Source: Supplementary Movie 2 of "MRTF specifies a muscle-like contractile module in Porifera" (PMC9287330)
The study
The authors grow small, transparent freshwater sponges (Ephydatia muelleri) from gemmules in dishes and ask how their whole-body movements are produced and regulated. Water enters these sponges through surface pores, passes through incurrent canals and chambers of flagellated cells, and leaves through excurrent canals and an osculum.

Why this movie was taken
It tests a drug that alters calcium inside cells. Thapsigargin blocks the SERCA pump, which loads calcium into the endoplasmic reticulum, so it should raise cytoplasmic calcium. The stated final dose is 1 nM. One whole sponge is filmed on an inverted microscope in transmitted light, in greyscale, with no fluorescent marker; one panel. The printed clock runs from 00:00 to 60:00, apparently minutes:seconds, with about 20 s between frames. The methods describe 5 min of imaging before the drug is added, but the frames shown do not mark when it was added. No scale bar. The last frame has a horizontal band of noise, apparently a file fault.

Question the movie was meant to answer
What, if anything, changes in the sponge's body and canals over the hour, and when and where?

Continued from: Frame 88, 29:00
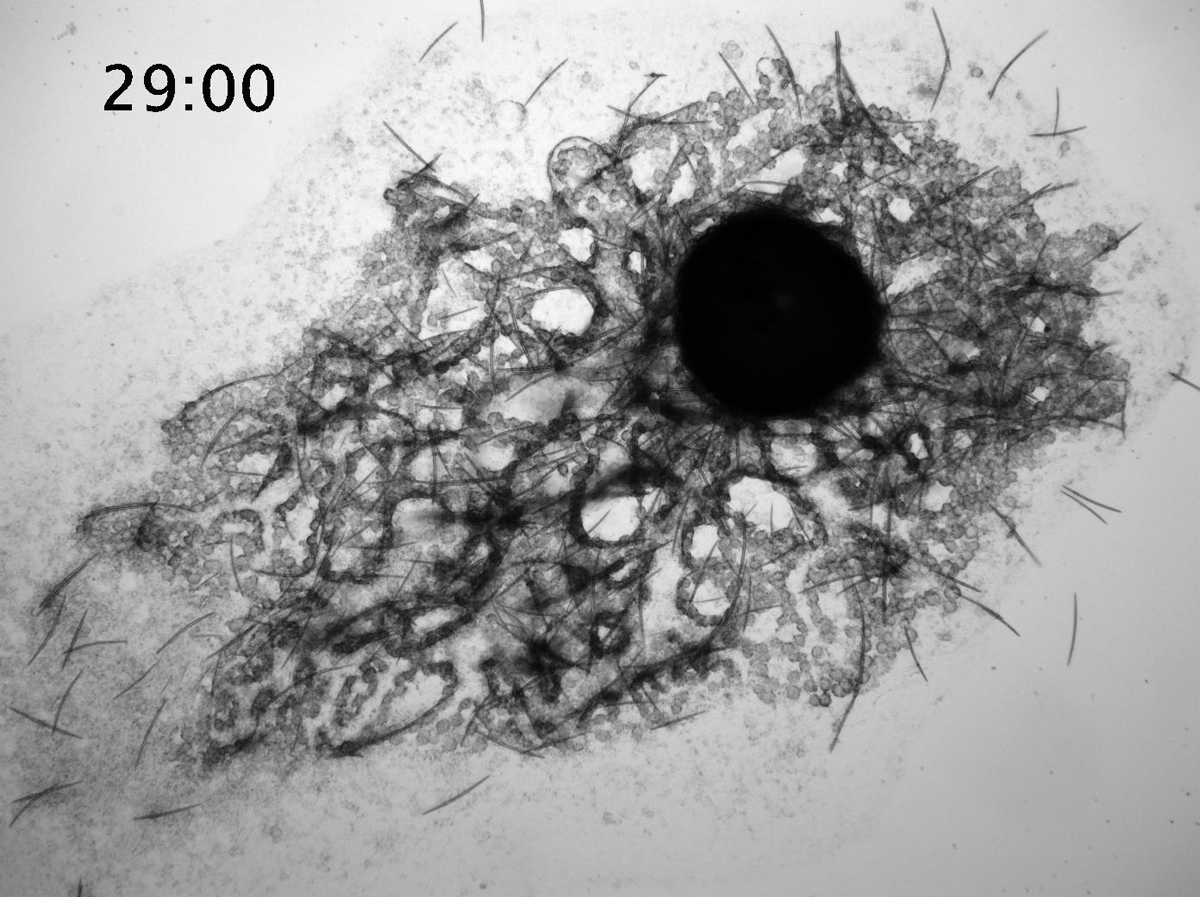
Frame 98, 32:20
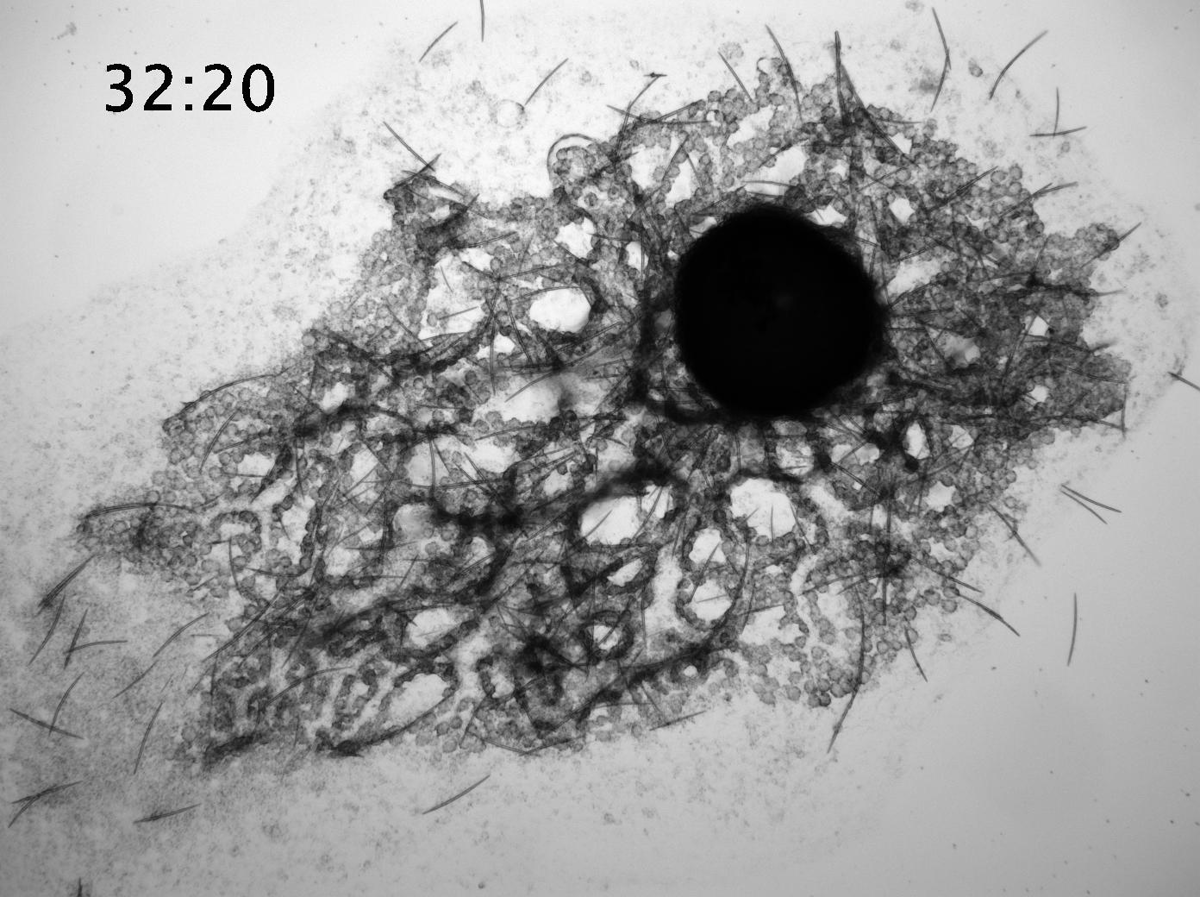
The sponge goes on relaxing, gradually and without a sudden step. The large cavity below the husk widens into an oblique opening, a new small opening clears just beneath it, and spaces between the husk and the lower choanosome brighten. Many chambers there that were blurred or packed now stand out as beads, as expected if pinacocytes are letting go and water is returning around them, though chambers settling back into focus would add to this.

The fold-edged channel, which had dimmed by 29:00, clears again as the edge of the translucent sheet passes outward beyond it, so that dimming was temporary rather than the start of its closure. The sheet's margin now lies farther out over the chambers, so the thin-walled compartment it probably bounds is still enlarging. Next to the channel, from about 30:40, tissue forms a dark curved band hugging the husk, perhaps a canal wall folding as its compartment empties. The lobe at the edge no longer swells, and chambers crowd its interior.

The sponge can therefore still lower its tension late in the hour. If SERCA is blocked, calcium clearance by other routes must suffice; a spontaneous cycle fits equally well.

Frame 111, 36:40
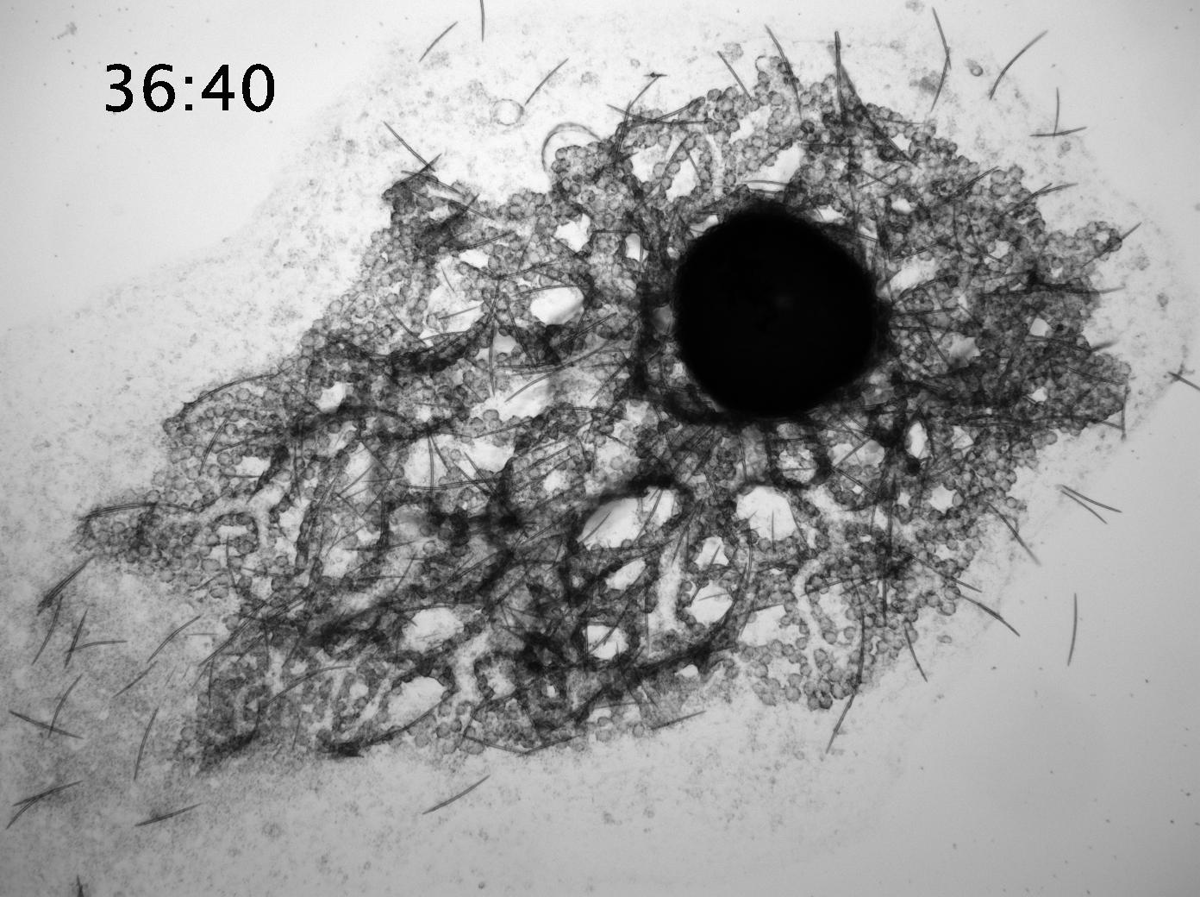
The sponge is close to fully relaxed, and its thin-walled compartments go on filling. A faint, closed outline, comparable in size to the husk, slides steadily outward over the chambers around the fold-edged channel, and the former balloon's wall on the other side of the husk moves out as well, to about a third beyond its earlier breadth. At the edge, the lobe's wall stands farther from the chambers inside, leaving a clear crescent. The chambers beneath hardly move, so these are probably raised blisters of pinacocytes or oscular outlets that pressure inside the sponge is stretching.

Cavities are no longer all opening. The small opening low in the choanosome keeps widening, but the oblique cavity loses about a third of its clear area between about 33:40 and 36:40, as tissue and the edge of a sheet creep over its margin, and the largest cavity below the husk dwindles slightly. This is gradual and local. The chambers stay as separate beads, without the paling and blurring that marked the onset at 04:00, so a second whole-body contraction is not evident.

Water is probably being redistributed as pumping pressure builds, though no flow is visible. Neither this nor the recovery shows whether thapsigargin is acting. The basal skirt remains spread.

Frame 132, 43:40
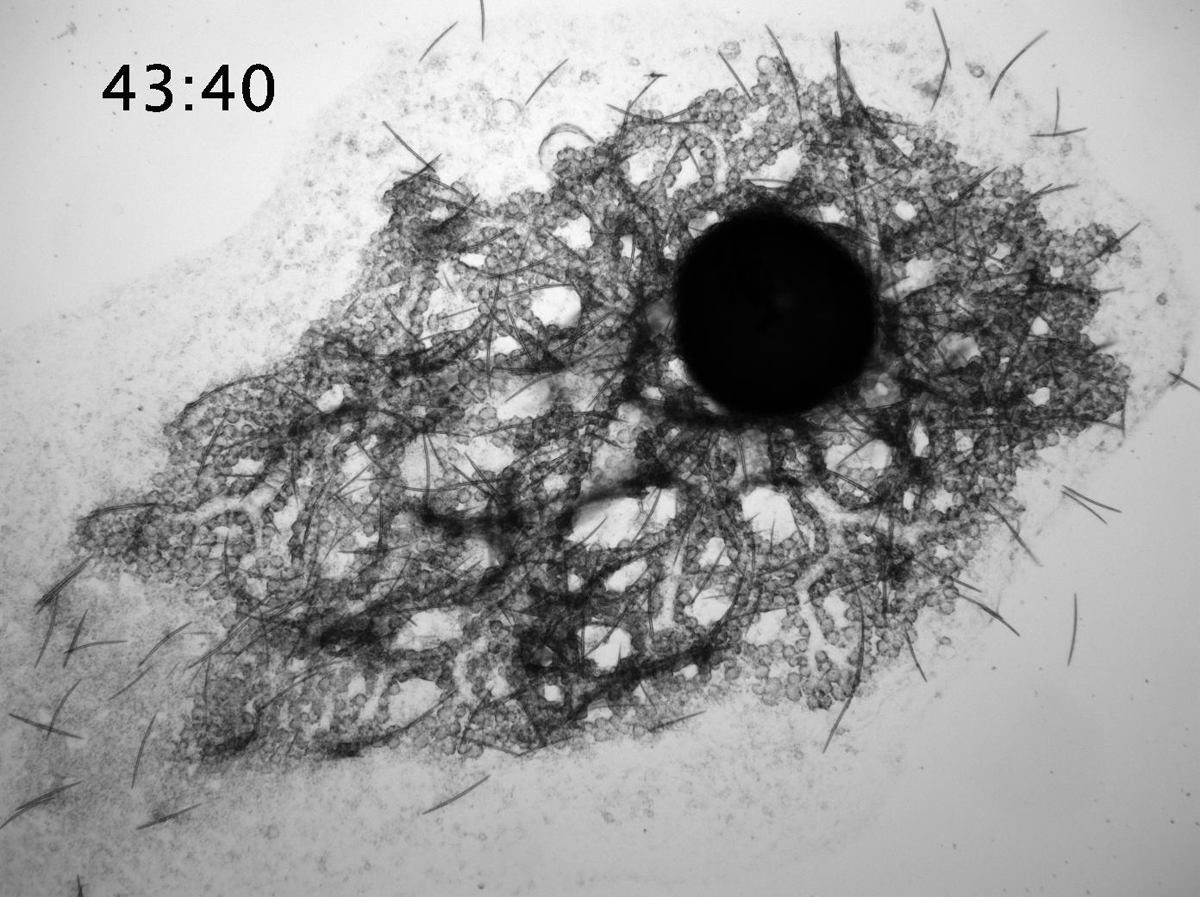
The sponge's thin-walled compartments now twitch while the rest of its body stays relaxed. From about 37:40 the large outline around the fold-edged channel and the former balloon's wall on the other side of the husk pull inward together, reaching their smallest near 38:40; the balloon's wall draws in by about a fifth. Both spread out again by about 40:00. The outline by the channel then pulls in a second time, still harder, from 40:20 to 41:00, and regrows only partly; the balloon's wall follows weakly and fades. A small space beneath the oblique cavity clears each time the sheet above it withdraws and dims when it returns, then stays clear.

Two compartments on opposite sides of the husk moving together suggest a shared drop in internal pressure, as when an outlet opens, or a coordinated twitch of the pinacocytes that wall them; the images cannot tell which. Each cycle takes about 2 min, far faster than the first contraction and its recovery.

The underlying chambers hardly move and stay separate beads. The oblique cavity partly reopens, the small opening low in the choanosome roughly doubles in area, and branching lanes become cleaner, while some openings near the edges narrow. Whole-body contraction from raised calcium is not evident; a brief local calcium release or a spontaneous twitch could suffice. The basal skirt stays spread.

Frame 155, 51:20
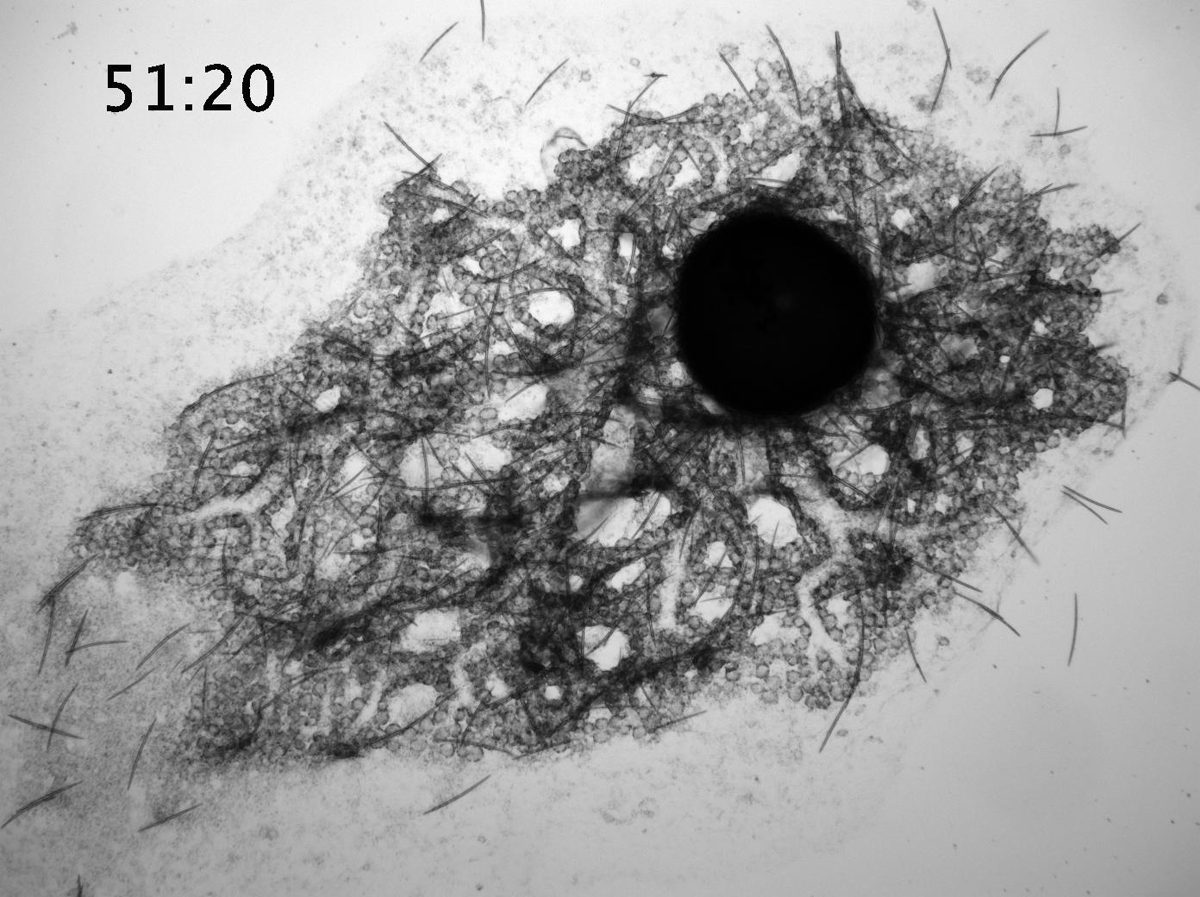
The sponge settles into slow, local adjustments, with no twitch like those before 42:00. Below the husk, the large cavity nearest it shrinks by about a fifth, back to nearly the size it had at 00:00, and several smaller openings narrow with smoother borders, while the branching lane beside them widens and becomes more continuous. A lane also clears between the oblique cavity and the nearby edge. Pinacocytes are probably regaining a resting tone around spaces that had overfilled during relaxation, with water passing into neighbouring, perhaps excurrent, canals; a weak partial contraction is also possible. The chambers stay dense, separate beads throughout, unlike the pale, blurred chambers of the first contraction.

The edge lobe reverses its earlier expansion: its thin wall draws back toward the chambers, so it is probably losing water. The rounded compartment on the husk's lower flank, which had been clearing, dims again, whereas a translucent space on the other side, below the husk, opens further.

Low, persistent calcium could set such a tone if thapsigargin is acting, but ordinary resting regulation fits equally well. The basal skirt stays spread.

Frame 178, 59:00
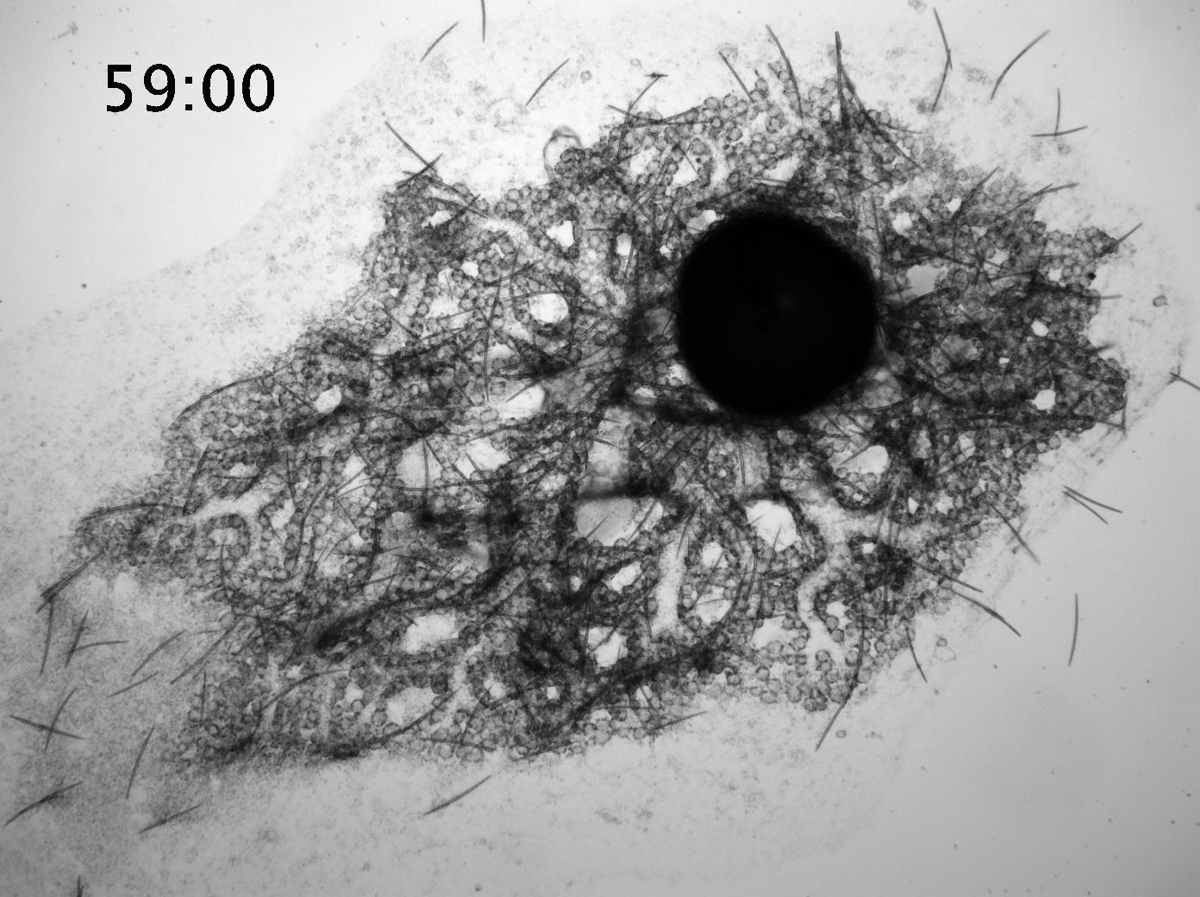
The sponge keeps to slow local adjustments right through 59:00, with no new contraction. The oblique cavity, now a rounded opening, goes on narrowing steadily and loses about a quarter of its clear area as tissue covers its margin, while a pale lane in the choanosome above it becomes cleaner. A large cavity below the husk gradually dims as if a thin sheet of tissue were moving across it, whereas the cavity nearest the husk holds its size. The compartment on the husk's lower flank becomes distinct again, so its earlier dimming was not lasting closure. The edge lobe shrinks further, to a small cap on its chambers.

Pinacocytes are probably trimming individual spaces at an almost constant overall tone, with water passing into neighbouring lanes. Chambers stay as sharp, separate beads in their cords, as they did at 00:00.

Through the hour the sponge has contracted, relaxed and twitched briefly at its thin-walled compartments, while the basal skirt stayed spread. Calcium-driven tension was therefore not locked on; without a marked drug addition or an untreated control in this movie, weak thapsigargin action and spontaneous activity remain inseparable.

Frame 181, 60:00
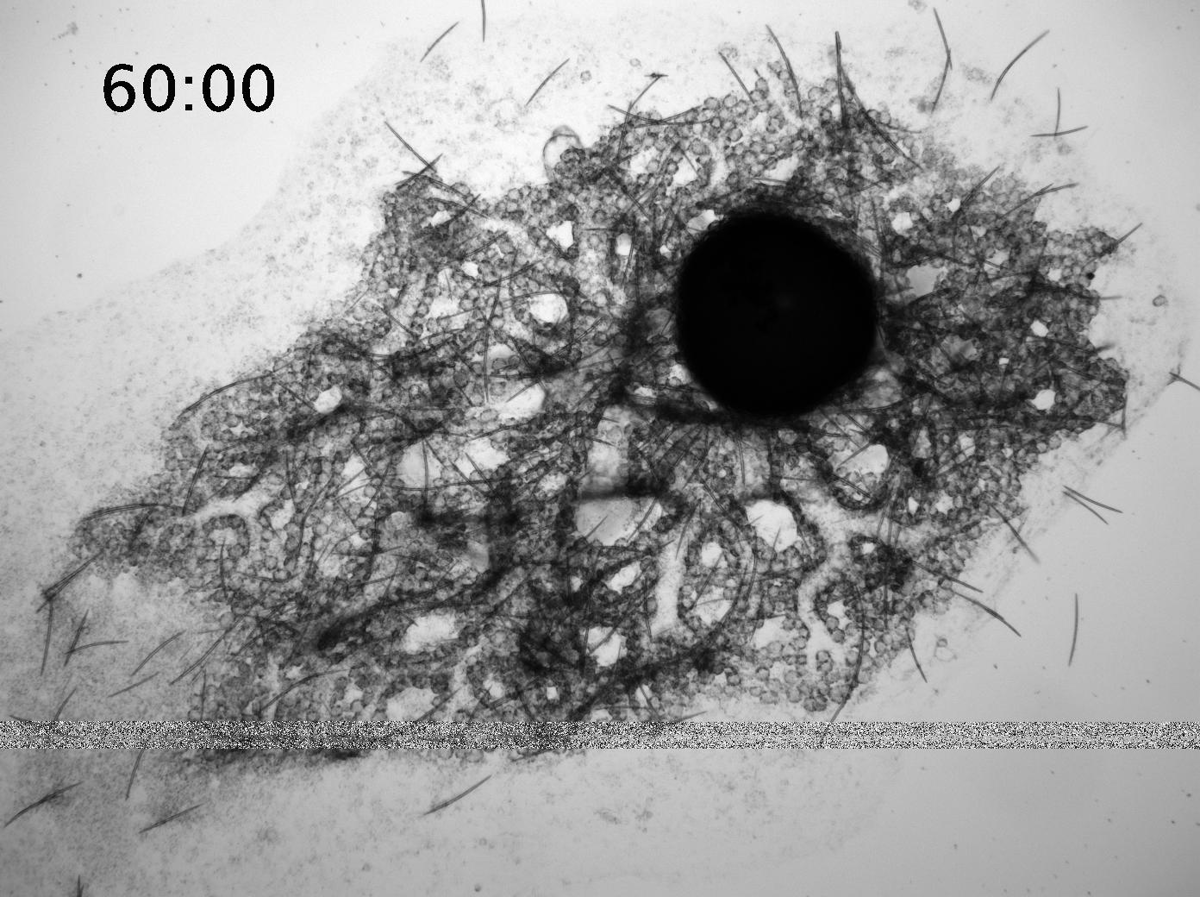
The sponge rests in the state it has held for several minutes: over this last minute the cavities below the husk, the branching lanes and the lobe at the edge keep their size and shape, and the rounded former oblique cavity narrows only slightly. The chambers stay sharply outlined in their cords, and the basal skirt remains spread. A file fault hides a strip across the lower choanosome in the last frame, so nothing can be said about that strip.

No contraction is under way as the movie ends. The sponge is again a body of open water spaces and separate chambers, as at 00:00, although individual cavities have not all returned to their first shapes: some are smaller, some larger, and some partly covered by thin sheets. Pinacocyte tone has probably returned to near its resting level.

The hour ends with many water spaces open and no sustained whole-body closure. If thapsigargin helped to set off the first contraction, its effect was transient, or cells cleared the calcium by other routes; this movie alone cannot decide.

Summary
The sponge is a water-filled body of canals and choanocyte chambers stiffened by spicules. In other work, *Ephydatia* contractions squeeze incurrent spaces while excurrent canals first fill and then empty (PMC11883242), probably through pinacocyte actomyosin. Here, tissue beside the husk crept slowly, then a body-wide contraction set in between 03:40 and 04:00. Change was fastest near 04:00 to 05:00 and slow tightening continued to about 20:40. Many openings closed and lanes widened between chamber groups, while a balloon-like compartment beside the husk appeared by 04:20 and then shrank steadily, to about a quarter of its breadth. From about 22:00 the sponge relaxed: cavities reopened, chambers separated into beads, and the balloon refilled, passing its former breadth by 29:00. By 36:40 it was nearly relaxed. Between 37:40 and 41:20 two thin-walled compartments on opposite sides of the husk twitched inward and spread again, while the chambers beneath hardly moved. Thereafter only slow, local adjustments followed to 60:00. The basal skirt stayed spread, so movement was mainly internal. Pinacocyte tension is inferred; some blurring probably reflects tissue moving in depth.

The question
The movie answers partly. It clearly shows one strong internal contraction (compare 00:00 with 07:40), relaxation from about 22:00, brief twitches of thin-walled compartments (37:40 to 41:20), and then near-rest. No second whole-body contraction occurs. The movie alone does not show whether thapsigargin caused the contraction: addition is not marked, and if the clock includes the 5 min baseline, the contraction began first. The paper's other movies make drug action more likely. A sponge given thapsigargin with L-NAME also contracts early, from about 05:00 on its clock, whereas one given thapsigargin with ML-7, an inhibitor of myosin light-chain kinase, shows no such contraction. These are single sponges, and a mechanically triggered sponge, without thapsigargin, shows similar closure and recovery, so the form of the response is not drug-specific. What can be excluded is whole-body contraction locked on for the hour. Assigning spaces to incurrent or excurrent systems remains probable, not proven.

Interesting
First, the balloon shrank while nearby lanes widened, then refilled as cavities reopened. Compartments may therefore empty independently, perhaps through local valves, wall tension or an osculum. I am sure of the timing, but not of the mechanism. Fluorescent beads or dye with optical sectioning would trace the water.

Second, the balloon and the outline on the other side of the husk twitched together near 38:20, each pulling in and spreading again within about 2 min. They may be raised blisters or oscular tubes that share one internal pressure; a conducted signal between pinacocytes could also explain it. I am confident of the movement, and their identity is a guess. Side-view imaging with tracer in the outflow, or calcium imaging, would separate pressure from signalling.

Third, a thin-walled lobe at the choanosome's edge was present at 00:00, flattened by 05:20, re-formed by 29:00, stood farthest from its chambers around 36:40 and shrank from 51:20. It could be a pressure-sensitive tent of surface pinacocytes, a natural gauge of internal pressure. Membrane dye, longer filming and pressure manipulation would test this.

